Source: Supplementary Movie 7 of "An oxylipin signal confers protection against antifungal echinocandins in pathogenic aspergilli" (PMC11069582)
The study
The authors grow the pathogenic mould Aspergillus fumigatus from conidia (asexual spores) in liquid medium in multi-well plates, with or without an echinocandin drug and with or without oxylipins (oxygenated fatty acids made by the fungus), and follow the conidia by time-lapse microscopy. Echinocandins such as caspofungin inhibit beta-1,3-glucan synthase, an enzyme that builds the fungal cell wall.

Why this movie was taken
It is the drug-only condition in a set of four for the wild-type lab strain CEA10; the others are vehicle only, oxylipin only, and drug plus oxylipin. Conidia are in glucose minimal medium (GMM) at 37 °C with 2 µg/mL caspofungin plus 1% ethanol, the oxylipin's vehicle. Single panel, phase microscopy, 10X objective, no fluorescent marker or stain; grey levels reflect how the cells diffract light. Images were taken every 15 min for 21 h, from 3 h to 24 h after inoculation. Scale bar 100 µm.

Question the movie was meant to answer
How do wild-type CEA10 conidia develop over time in caspofungin without added oxylipin, and do they all behave alike?

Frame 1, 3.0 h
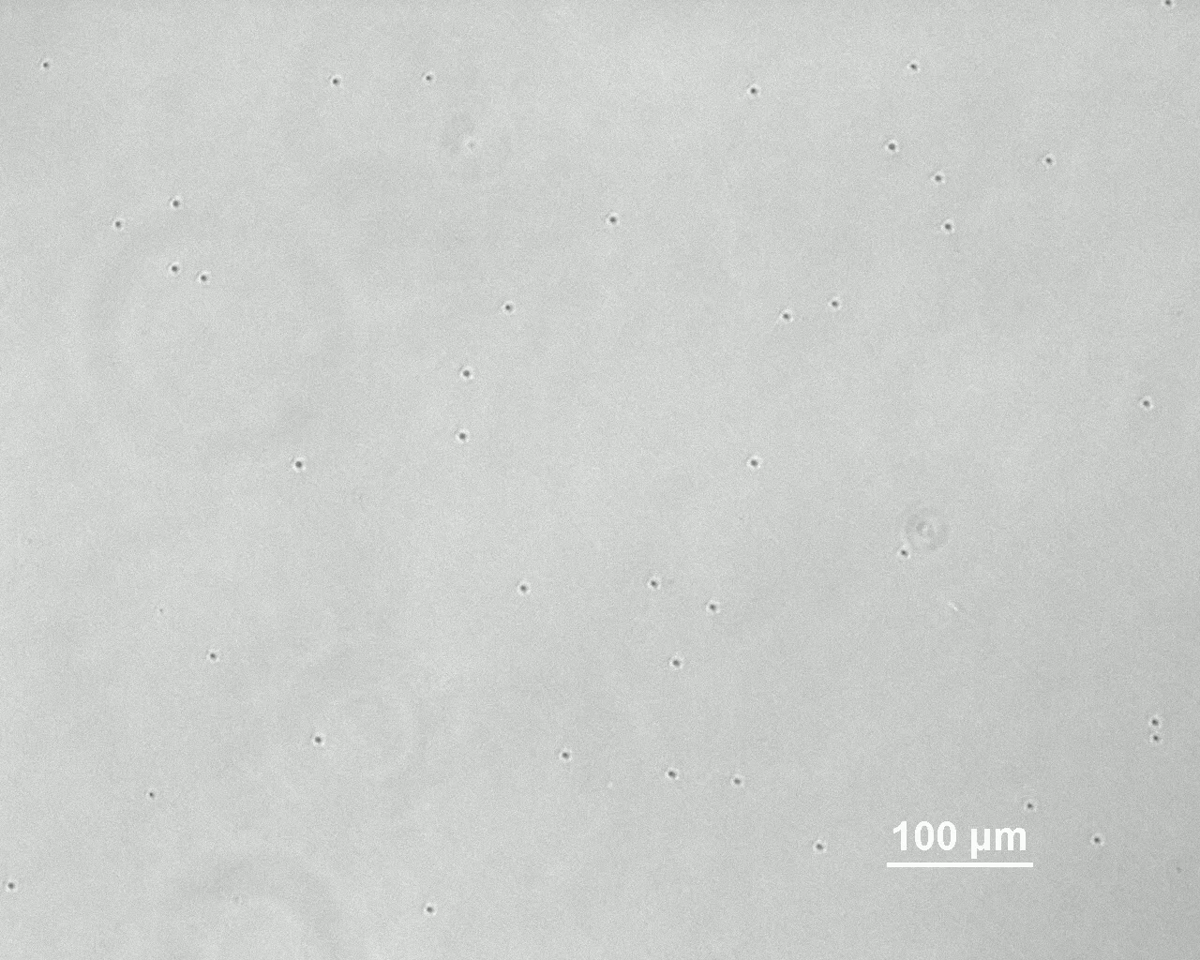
Each *Aspergillus fumigatus* conidium is a dormant spore, typically 2–3 µm wide and armoured by a melanin and hydrophobin coat over a glucan–chitin wall. In glucose medium at 37 °C, such spores normally break dormancy, take up water and swell evenly for several hours, then polarise: secretory vesicles converge on one site and push out a germ tube, which extends at its tip and branches into a hyphal network. Tip growth needs new wall continuously, because turgor pushes against the softest, newest wall. Beta-1,3-glucan synthase at the tip supplies the main scaffold, and caspofungin blocks it. In other work on this species, the drug bursts tips and produces short, stubby, heavily branched hyphae while older compartments can stay viable, with chitin raised in compensation [PMC4576100]. The experiment therefore asks how far each spore gets with that scaffold compromised, and whether all respond alike.

At 3 h the population is still before polarisation: about forty scattered, mostly solitary conidia remain compact, round and dark, and none carries a germ tube. Swelling may have begun, but a single time point cannot show it. Spores in the companion vehicle movie look much the same at 3 h, so no drug effect can yet be read.

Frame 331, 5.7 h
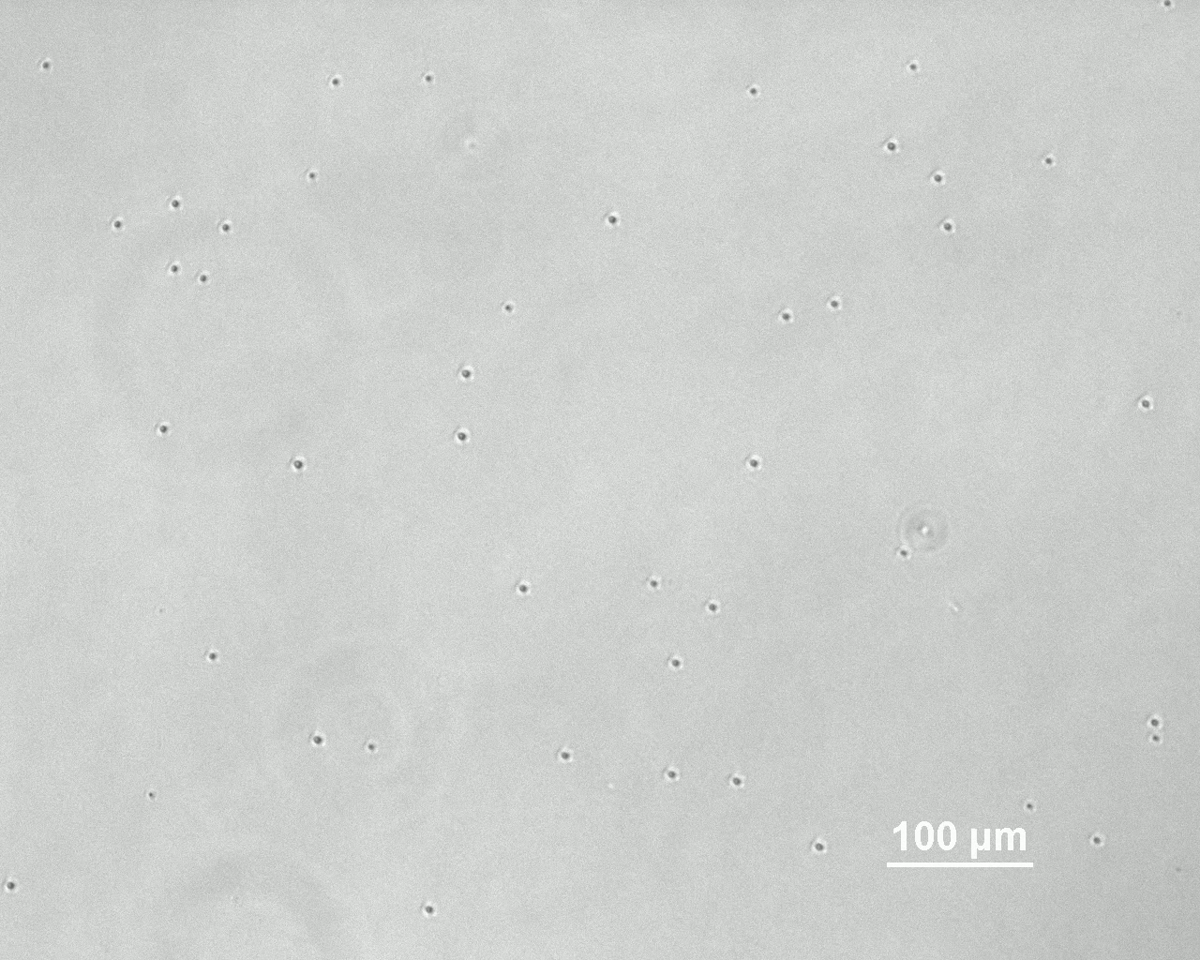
The conidia are most likely in isotropic swelling: they take up water and restart metabolism while the wall loosens and expands evenly, before any growth site is chosen. Their median outline has gained about a third in area since 3 h, whereas the small spore toward the lower left gains little and one near the top does not change. That contrast within one steady field argues against a focus shift. It is an early sign of uneven germination timing, which is usual in this species even without drug [PMC7825634].

No conidium has pushed out a germ tube, and none has visibly burst. Caspofungin has therefore not caused overt lysis so far, probably because the existing spore wall still carries the load and little new tip wall is being demanded. Spores in the vehicle movie enlarge by a similar fraction and also lack tubes at this time, so the drug is not visibly slowing this stage.

Four additional conidia appear, fully formed, between about 3.7 and 4.5 h. They have probably settled from the medium, since spores do not divide at this stage.

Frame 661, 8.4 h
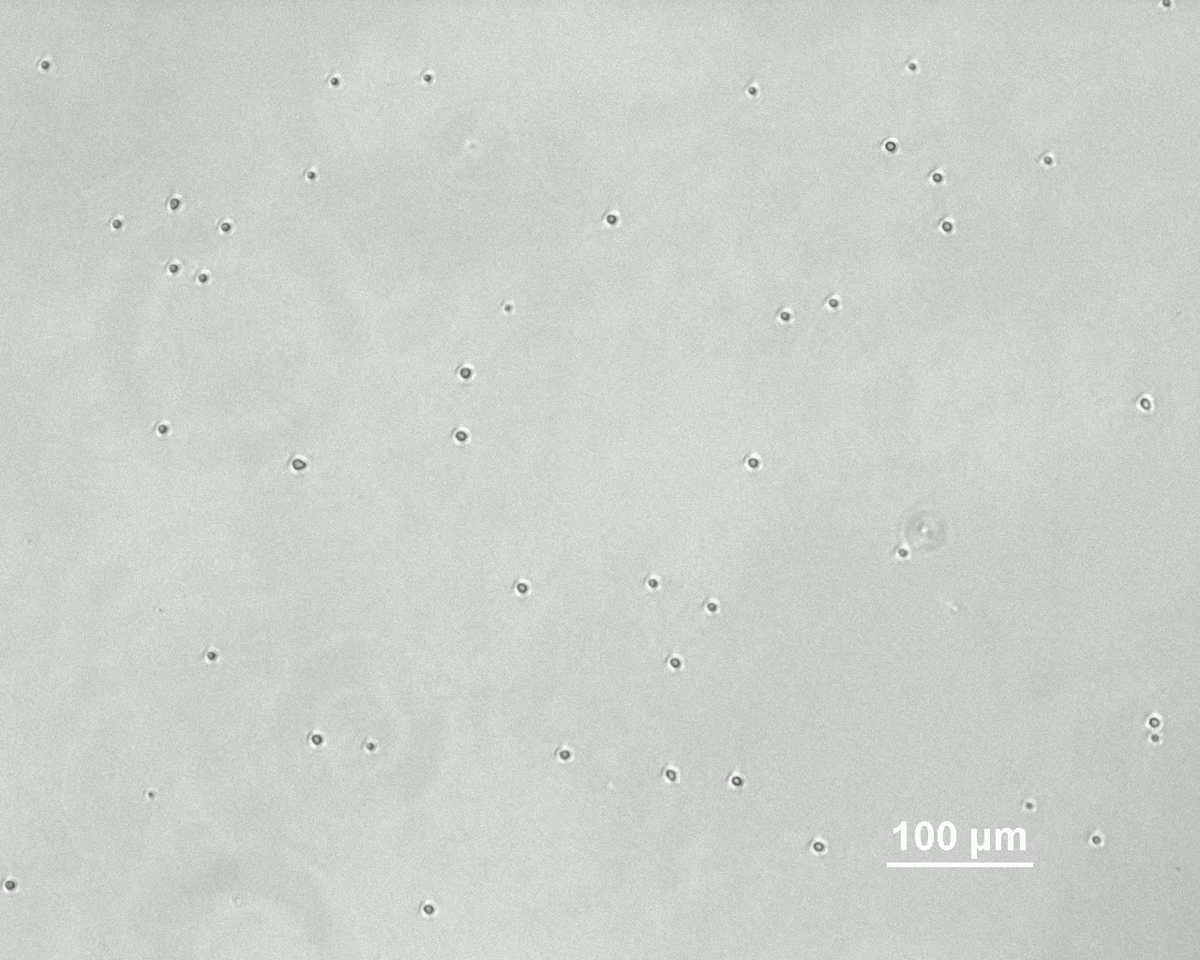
The conidia are now plainly swelling, which supports the earlier reading, and the fastest are probably starting to polarise. Most have broadened gradually, and the larger ones now show a paler interior within a dark rim, as expected when a hydrated cell becomes large enough to resolve. A few, including the leading spore left of centre and the one near the right edge, look egg-shaped by 8.4 h. This may be the first bulge of a germ tube, where vesicle delivery and new wall synthesis become focused, but no tube has yet emerged.

Timing is diverging. Several spores have barely enlarged, and in the close pair near the right edge one has swollen while its neighbour stays small. Because the two share medium and drug, the difference probably lies in the spores themselves, such as dormancy depth or viability.

None has visibly lysed, so caspofungin permits isotropic growth here; tip extension, the more demanding test, is just beginning.

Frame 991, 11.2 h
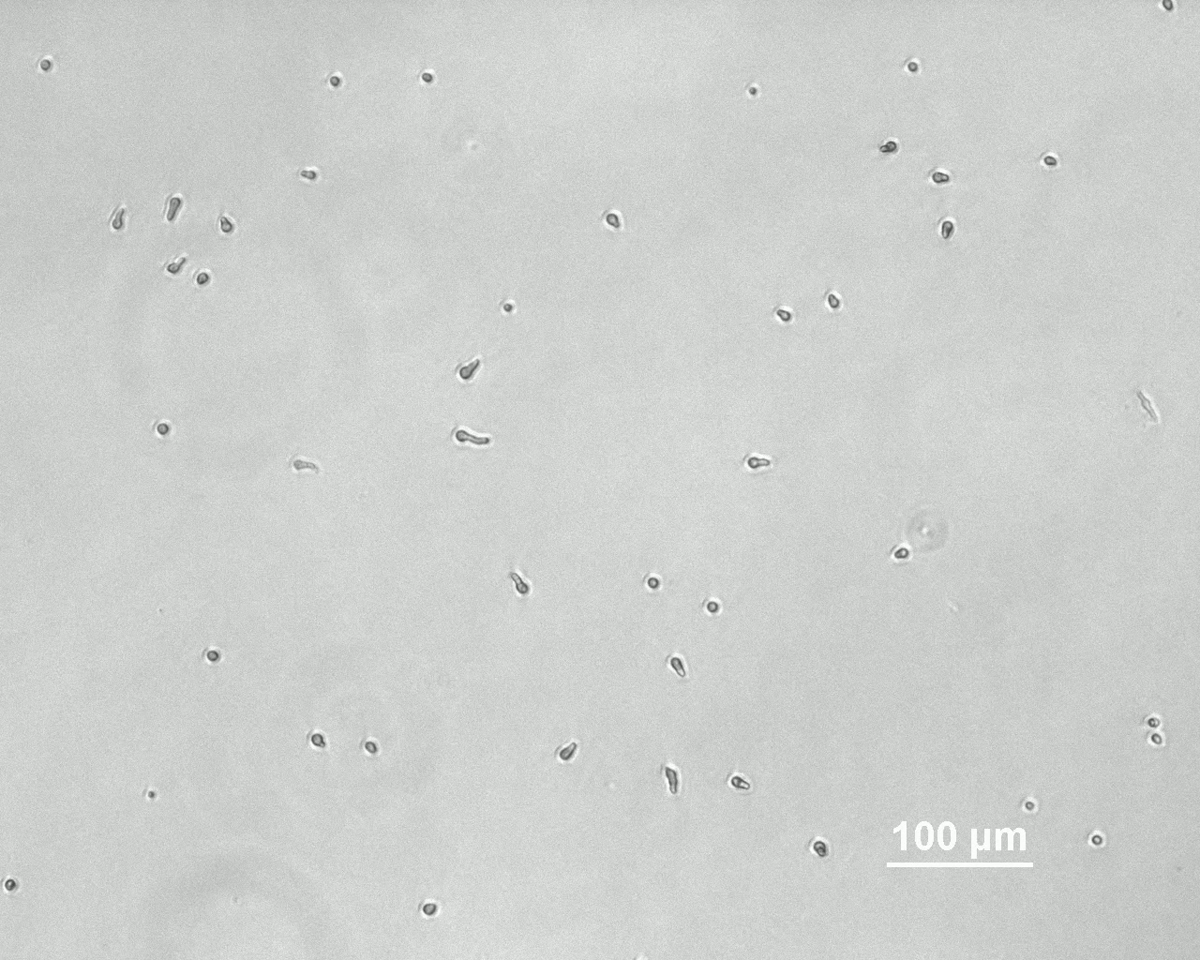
The conidia have crossed from even swelling into polarised growth, and some of the first cells to do so are failing. The egg-shaped spores were indeed starting germ tubes: the one left of centre pushes out a short, club-shaped tube from about 9 h, then pales within a single 15-min interval at about 10 h and stops growing. The early spore near the right edge elongates at both ends until 11.0 h and is a faint ghost by 11.2 h. The larger spore of the close pair near that edge shows a second outline inside it from about 10 h, probably a tube growing along the line of sight, then shrinks and loses contrast at 11.0 h. Such sudden losses fit lysis, with dense cytoplasm escaping as turgor ruptures a glucan-poor wall, probably at or near the tip, although the breach itself is not resolved. More than forty spores followed in the vehicle movie show no such loss over these hours, so the drug is the likely cause.

Roughly half of the population now carries a bulge or short tube, much as in vehicle, and most of these cells remain dark and intact, so germination in drug is not immediately fatal. They may be reinforcing the wall, perhaps with chitin, or simply be earlier in extension. Several spores remain round; one near the top has shrunk without forming a tube, possibly from lost turgor.

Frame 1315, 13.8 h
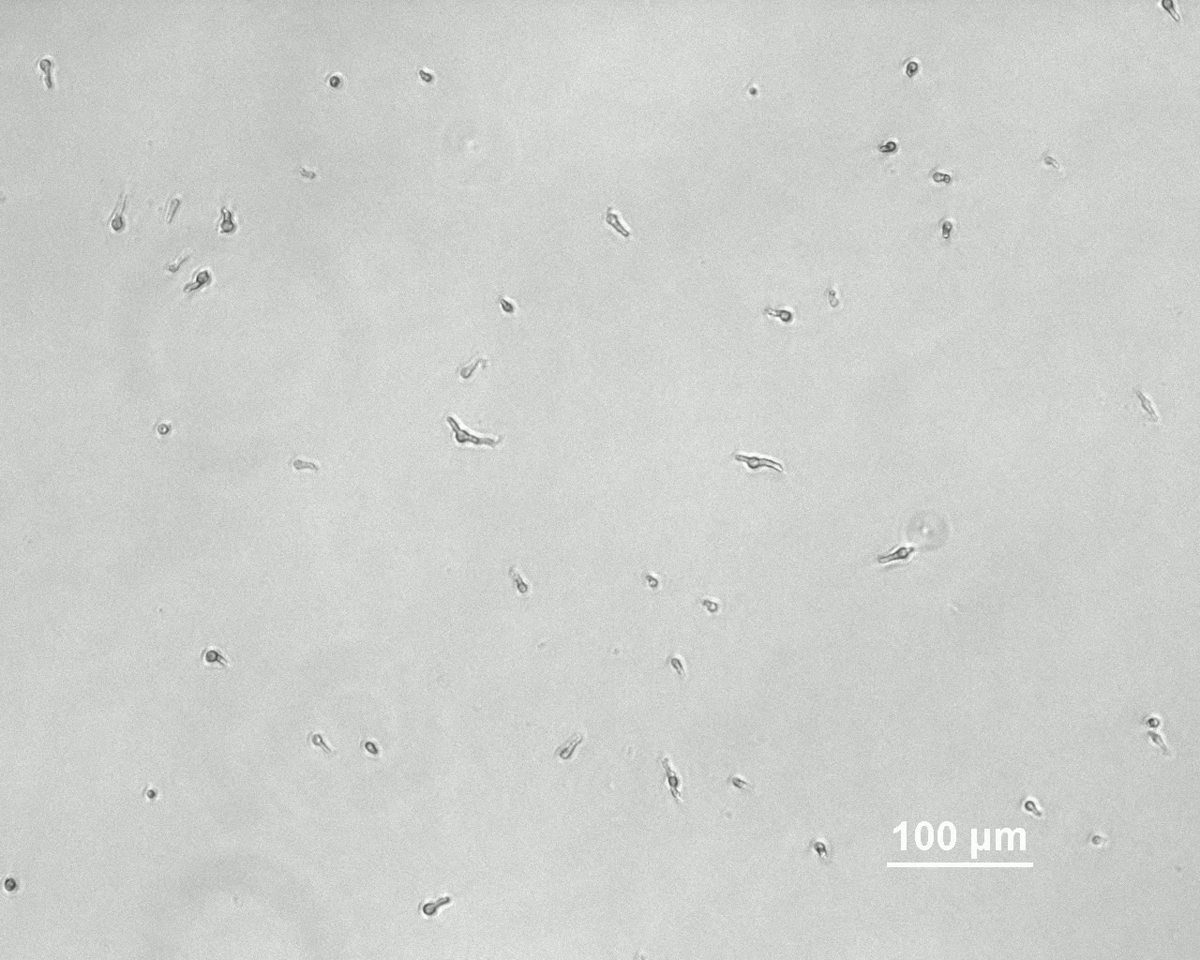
Caspofungin is now killing many germlings as they push out new wall, so much of the earlier survival was only a delay. Nearly twenty cells lose contrast abruptly, each within about 15 min, in a staggered series rather than together. Two in the upper-left cluster fade between 11.6 and 12.1 h, one with faint material beside it, probably spilled cytoplasm. Most carry a bulge or short tube, but one below that cluster pales at 12.2 h while still looking round, so failure need not await a visible tube. The ghosts keep their shape, so some wall, probably including chitin, outlasts the cell's contents.

Rupture is not always total. One germling in that cluster loses contrast along its tube at 12.7 h while its spore body stays dark. At about the same time the long germling left of centre loses only the outer half of its tube, and pale and dark parts meet at a sharp transverse line, as expected if a septum or plug sealed the rest. The germling above and to its right does the reverse: its spore body pales at 13.2 h while its tube keeps growing.

The long germling had already begun a second tube opposite the first, and two germlings to its right do likewise. Vehicle spores commonly do this too, so it need not be compensatory. Meanwhile, late spores send out first tubes, and the small lower-left spore finally swells, so it was delayed rather than dead.

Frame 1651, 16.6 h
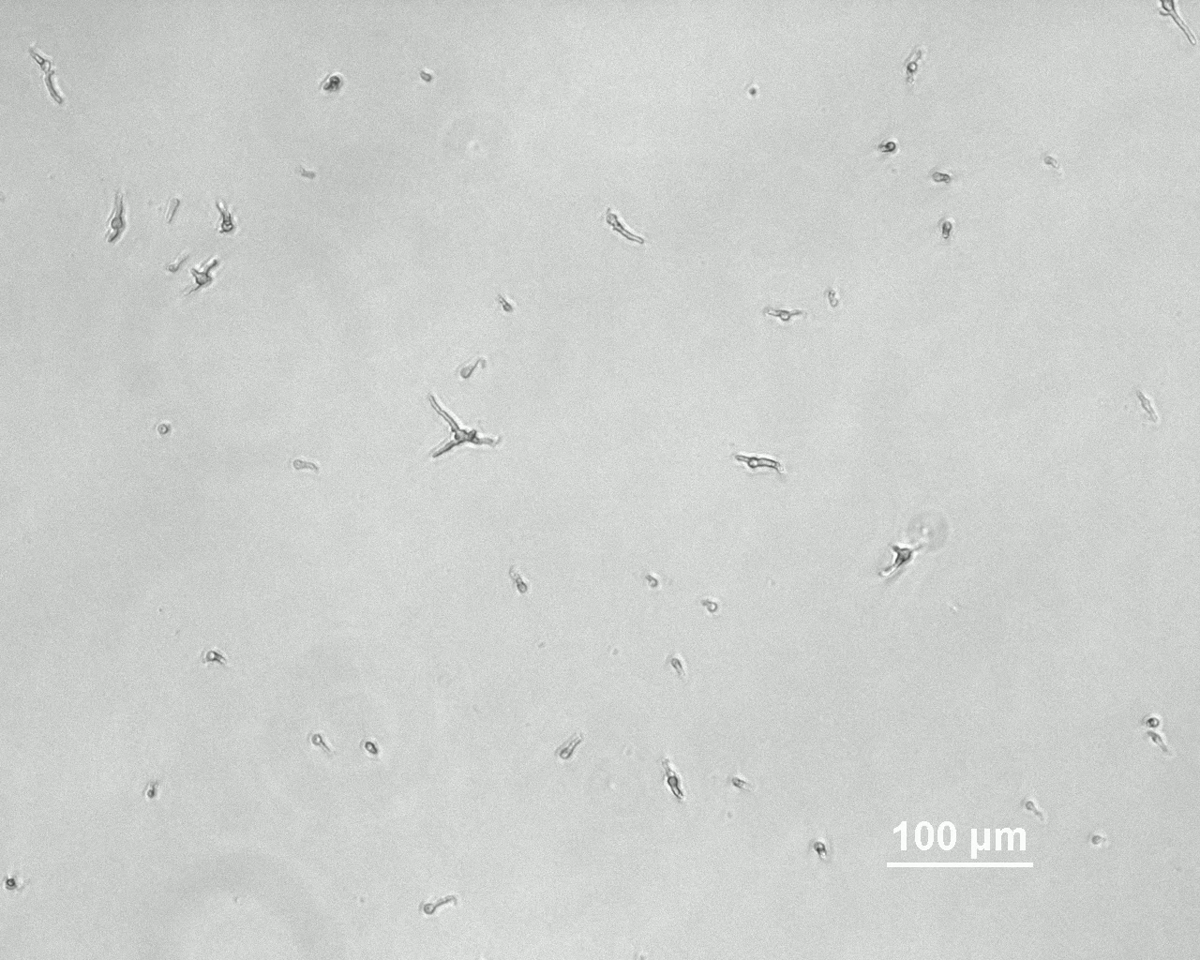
Some damaged germlings are now regrowing, so rupture of a tube need not kill the whole cell. The upper-left germling that lost its tube contents while its body stayed dark sends a new tube from the opposite side, clear by 15.2 h, and dark contents also advance from its body back into the emptied tube. A neighbour's older tube fades as fresh growth emerges from its body, and a germling right of centre does much the same after 15.7 h. This supports the idea that a septum or plug confines the loss. In other work, germlings without septa did not regrow after lysis in caspofungin, whereas older hyphae did, sometimes inside the emptied wall [PMC12884456].

Regrowth is not the same as rescue. A germling in the upper half, right of centre, empties its first tube at 13.7 h, starts another on the opposite side and is lost whole at 16.0 h; one near the top right repeats that sequence and empties at 16.5 h. The leading survivor, already short of its first tube's outer half, adds a third arm from about 14.5 h, which extends roughly 20 µm by 16.6 h, so its intact part still supports tip growth, perhaps through chitin reinforcement or residual glucan synthesis.

Killing continues elsewhere: one germling near the bottom edge pales at 14.7 h. A round spore near the top first bulges sideways around 16 h, while the shrunken one farther along the top remains inert.

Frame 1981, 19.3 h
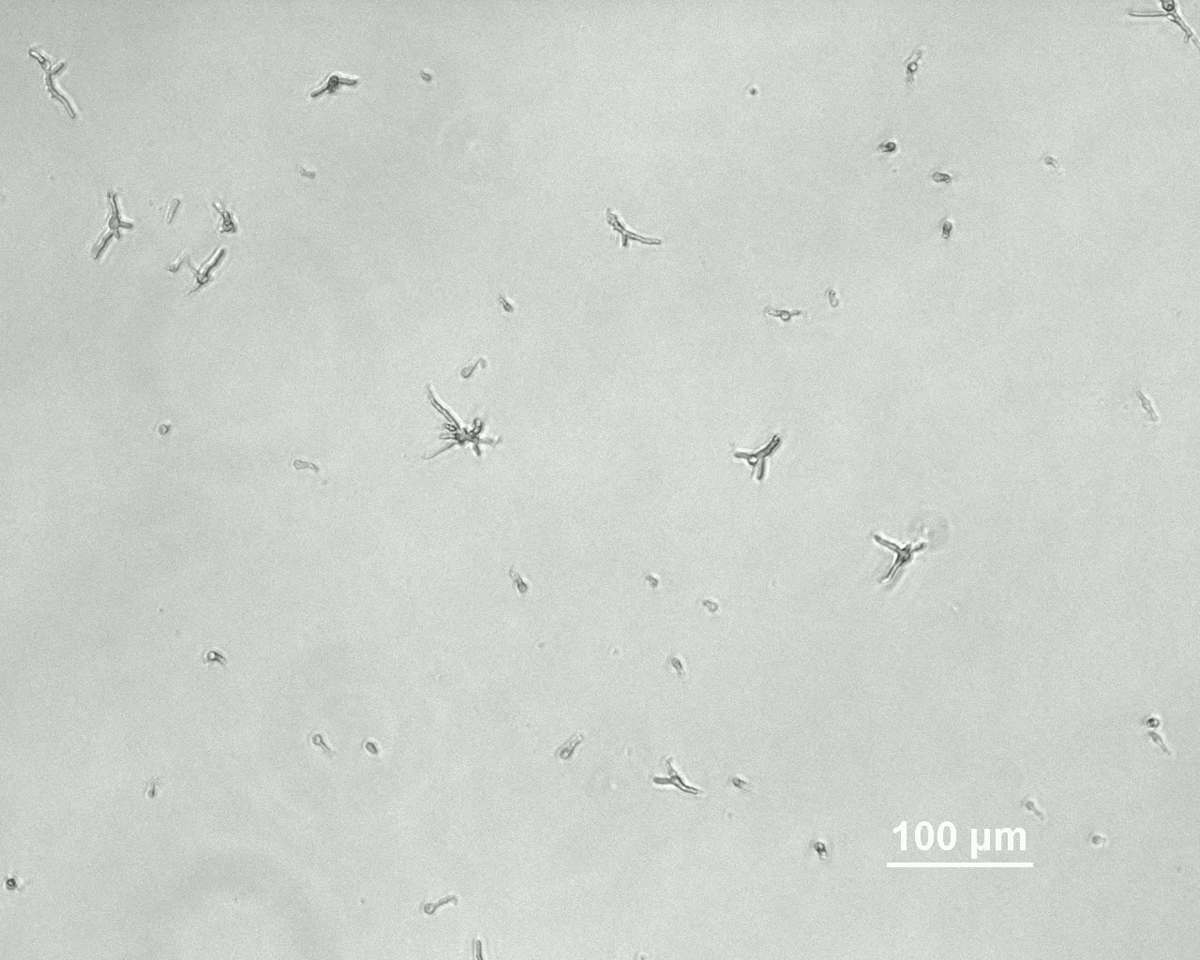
The population is splitting in two: roughly ten survivors are branching, while most other germlings are stalled or empty. The leading survivor shows how loss and regrowth are linked. Short branches begin to crowd out of its dark body from about 17 h; at 17.7 h two of its long arms lose contrast together, the lower one along its length and the upper one only beyond a sharp boundary. After 18.5 h dark contents advance again by several micrometres along the emptied part of the upper arm. That fits new growth inside the old wall or recovery of the old compartment, both reported for this species in caspofungin [PMC12884456]. When a tip fails, vesicle delivery probably shifts to new polarity sites in the intact compartment. Such dense, stunted branching is typical of this species in caspofungin.

Other damaged survivors branch too. The germling above and to the right of the leader, whose spore body paled earlier, keeps extending its tube while a side branch emerges from about 18 h, and the survivors right of centre add arms up to roughly 20 µm long. A compact cell near the top sends tubes in opposite directions from about 18 h.

Killing is slower but continues. The late-germinating small spore toward the lower left empties in steps between 16.7 and 18.0 h, and an egg-shaped germling to its right, unchanged in shape since about 12.5 h, pales at 17.7 h, so stopping growth does not ensure survival.

